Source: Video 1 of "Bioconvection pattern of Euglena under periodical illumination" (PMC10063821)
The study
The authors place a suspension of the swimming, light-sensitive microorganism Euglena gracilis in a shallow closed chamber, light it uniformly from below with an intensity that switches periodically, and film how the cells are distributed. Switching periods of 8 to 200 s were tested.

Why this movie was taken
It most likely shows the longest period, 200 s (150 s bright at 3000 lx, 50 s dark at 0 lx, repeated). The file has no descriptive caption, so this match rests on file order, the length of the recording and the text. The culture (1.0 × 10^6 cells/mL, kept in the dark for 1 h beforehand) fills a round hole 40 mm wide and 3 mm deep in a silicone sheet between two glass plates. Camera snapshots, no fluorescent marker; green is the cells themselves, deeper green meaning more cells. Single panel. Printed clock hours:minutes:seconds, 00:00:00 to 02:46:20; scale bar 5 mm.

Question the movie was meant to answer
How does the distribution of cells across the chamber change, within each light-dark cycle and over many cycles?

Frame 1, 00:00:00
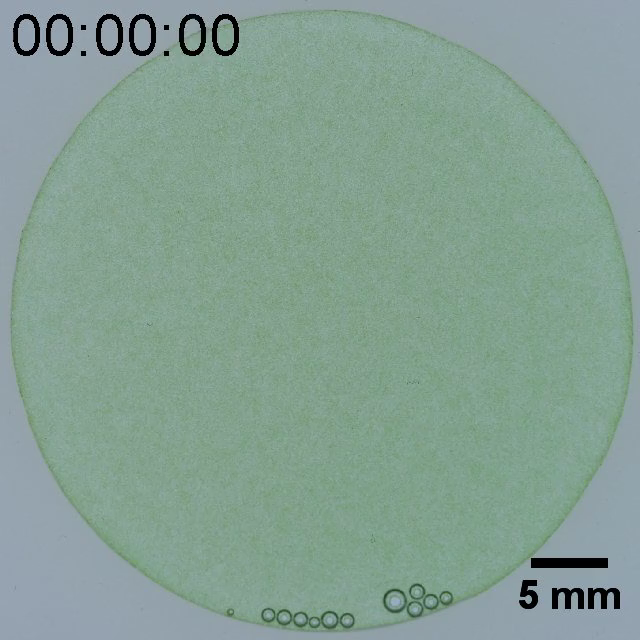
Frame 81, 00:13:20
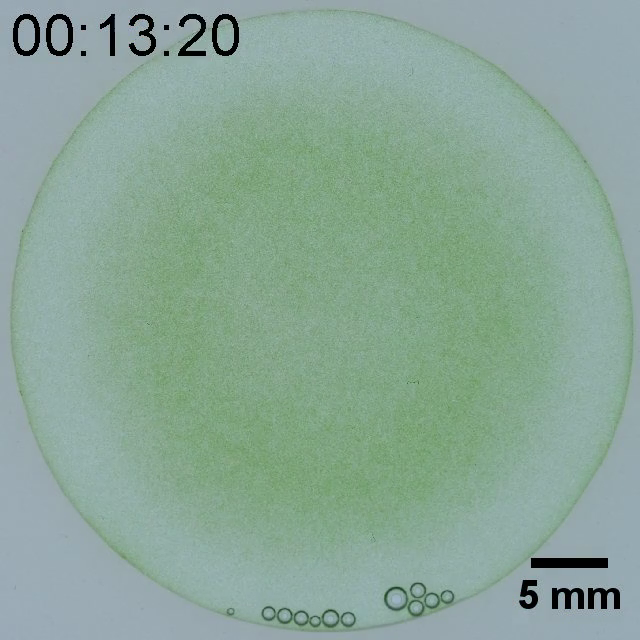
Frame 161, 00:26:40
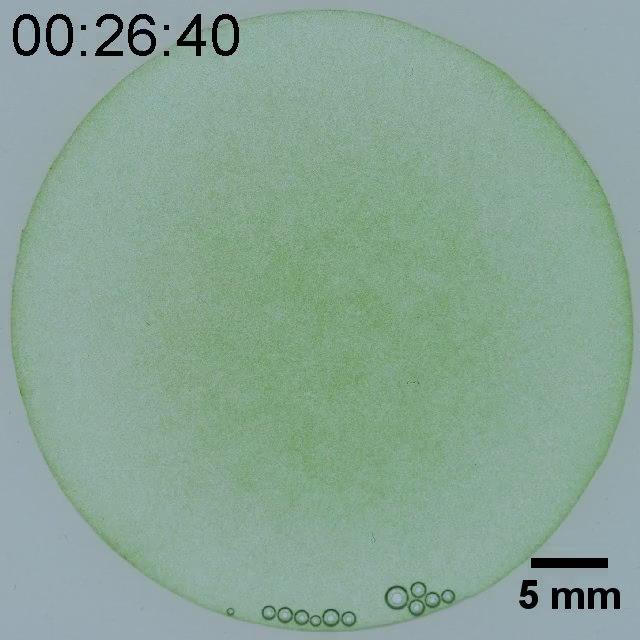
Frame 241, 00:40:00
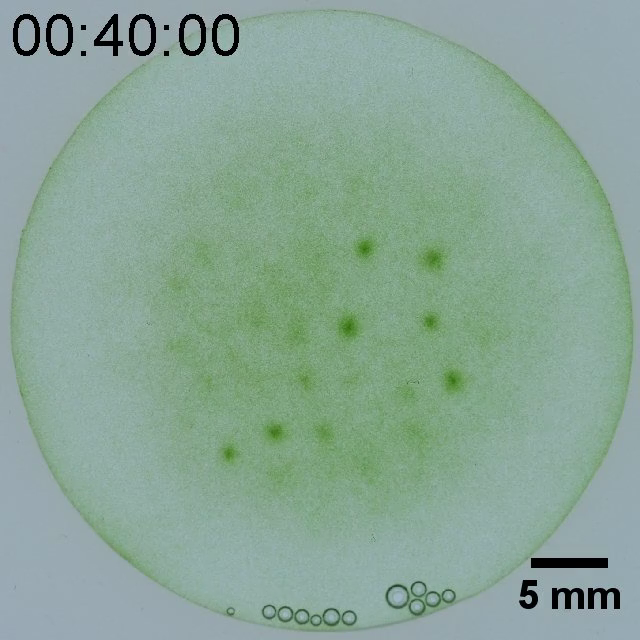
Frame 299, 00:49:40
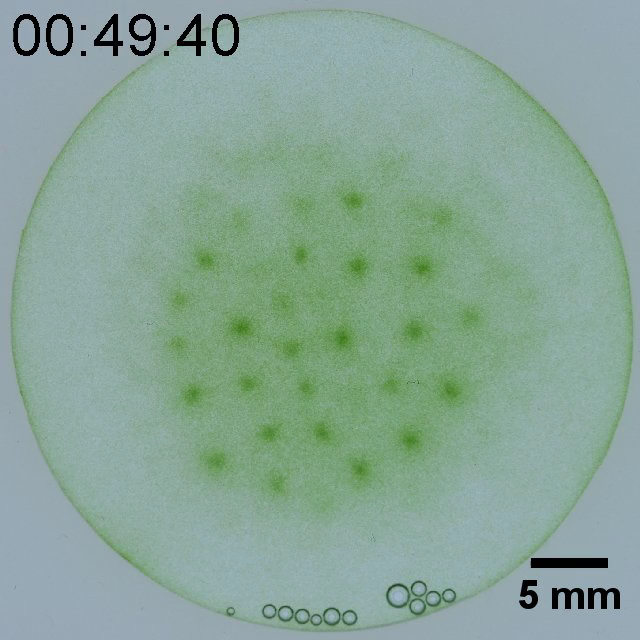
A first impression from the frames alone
Plume-building in light fails for several cycles, then recovers with a different array. Seen: about 150 plumes stand at 00:04:40. Late-light plumes become fewer (00:15:20), almost absent (00:22:00), isolated (00:28:40), then exceed thirty by 00:35:20, under what should be an unchanged schedule. Known: Euglena phototaxis changes sign with intensity and cells adapt to light; the culture had been dark for 1 h. Inference: plain build-up to a repeating state does not explain a collapse and revival. Options are a transient change in light response as dark-kept cells adapt, or a re-entrant instability in which the first array spreads cells too thinly and lateral gathering must re-concentrate them. The centre was already refilled at 00:26:40 while plumes were still weak in light, so density alone fits poorly.

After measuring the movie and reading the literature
Known collapse and return of Euglena plumes
Under a repeating light-dark schedule the swimming Euglena in one recording first make about 150 plumes, then for several cycles hardly any, then about 40 in the middle of the dish; the dip is real, but the source paper already describes, counts and explains it.

What cannot be settled comes first: the movie shows no single cells, no depth and no replicate, so the cause is inferred.

Euglena lit from below swim upward, pile up near the top and sink in plumes. Light was on for 150 s and off for 50 s, repeatedly. The reader saw plumes fill the dish, nearly vanish for several cycles, then return in the middle. That is correct. Late in light windows 1 to 11, spots number 150, 150, 123, 19, 1, 1, 4, 17, 40, 43 and 48. At the low point contrast equals that of the window before any plume existed. Red and blue channels agree, the background is steady and the windows are equally long. The returned array is central and more widely spaced, and successive late-light patterns are uncorrelated in the dip.

Timing changes too: plumes appear after 20 s at first, then 40 and 120 s, then not before the light goes off, then sooner again. 'Failure' may therefore be a delay longer than the light window; that is inference.

Density alone does not explain the collapse. At matched projected density 22 of 22 tiles form plumes in window 3 and 0 of 17 in window 5, a result that holds across tile sizes, thresholds and channels, while the centre grows denser. Density still matters within a window. In windows 9 to 12 equal-density tiles succeed again (6 of 7, 9 of 9, 7 of 7 in windows 9, 10 and 12), so crowding may not be the whole of the return. A further test complicates this: faint patterns survive the dark, with correlations of 0.20 to 0.40 during the revival against nulls of 0.12 or less. Recovered responsiveness and carry-over therefore cannot be separated.

The source paper has the essentials. It reports three good cycles, five failed ones and recovery, plots the spot counts (Fig. 2B) and the space-time diagram (Fig. 2A), and proposes that dark-kept cells start sensitive, adapt after several hundred seconds of light, and form plumes again once lateral gathering raises local density. The reader's first option is the authors' explanation; the density-only version of the second fails for the collapse.

Video 2, with a 20 s period, declines without a revival and is no replicate. Light-history loss of sensitivity is known in Chlamydomonas; the Euglena photophobic change is slower and attributed to metabolism.

Verdict: real and already in the source paper. The density-matched comparison is a small addition from one dish.

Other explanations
1. Density alone. Against: 22 of 22 versus 0 of 17 tiles at matched projected density, while the centre becomes denser. Caveat: OD does not show depth. About 5%.
2. Responsiveness falls and then itself recovers, crowding secondary. For: equal-density tiles pass again, 0 of 8 in window 7, 6 of 7 in window 9, 9 of 9 in window 10. Against: carry-over explains the same data. About 10%.
3. Carry-over of unfinished plumes through the dark. A further test strengthened this rival: end-of-light to next-start correlation is 0.84 (1-2), 0.53, 0.13, 0.08, 0.32 (5-6), 0.20, 0.29, 0.40 (8-9), 0.53, 0.73 (10-11), against rotated nulls of 0.12 or less in size; removing the static image from frame 1 does not change it. My earlier wording that windows 8-9 were not clearly above background was wrong. Even the faint pattern is partly remembered, so carry-over may help the return. It does not explain the collapse. About 10% as main cause of the return.
4. Lamp, exposure or timing. Background and window length steady; auto-exposure could hide a lamp change. Under 5%.
5. Phototactic sign reversal. Not testable; inward gathering continues during the dip, so none is needed.

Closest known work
PMC10063821 (opened, source): same movie, same collapse and revival, same spot counts, and the adaptation-plus-crowding explanation. Left as new: only the density-matched comparison and the weak carry-over measure, from one dish.
PMC5471259 (opened): dark-adapted Chlamydomonas under 15 s on / 90 s off cycles lose phototactic sensitivity to about 46% of the start, with no dark re-adaptation seen. Same idea of light-history acclimation; another species, no bioconvection, no revival.
PMC5325543 (opened): Euglena photophobic responses change over 2.9-3.1 h, attributed to metabolic state rather than blue-light adaptation. Slower, a different response, and no direct support for adaptation within minutes.
PMC5199022 (opened): Euglena flux along light gradients; supports lateral gathering, no light cycling.
PMC11588070 (search result only): selection between positive and negative phototaxis in Euglena.

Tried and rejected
A loose spot threshold gave 14-16 false spots in windows 5-6; replaced by a strict one giving 1. Tile growth rates were unusable: none qualified in windows 5-6, and saturated tiles bias the others. A fitted density threshold is descriptive only: window 7 rests on 1 of 50 tiles and its value moves from 0.150 to 0.186 with tile size, and with a contrast threshold of 0.05 or a wide density window its late value settles near 0.09-0.10, so an earlier figure of about 0.07 is not robust. The claim that carry-over in windows 8-9 was at background was withdrawn. Lamp drift and unequal windows were not found. Video 2 shows no matching dip. Searches for another report of plume collapse and revival under light cycling returned only the source.

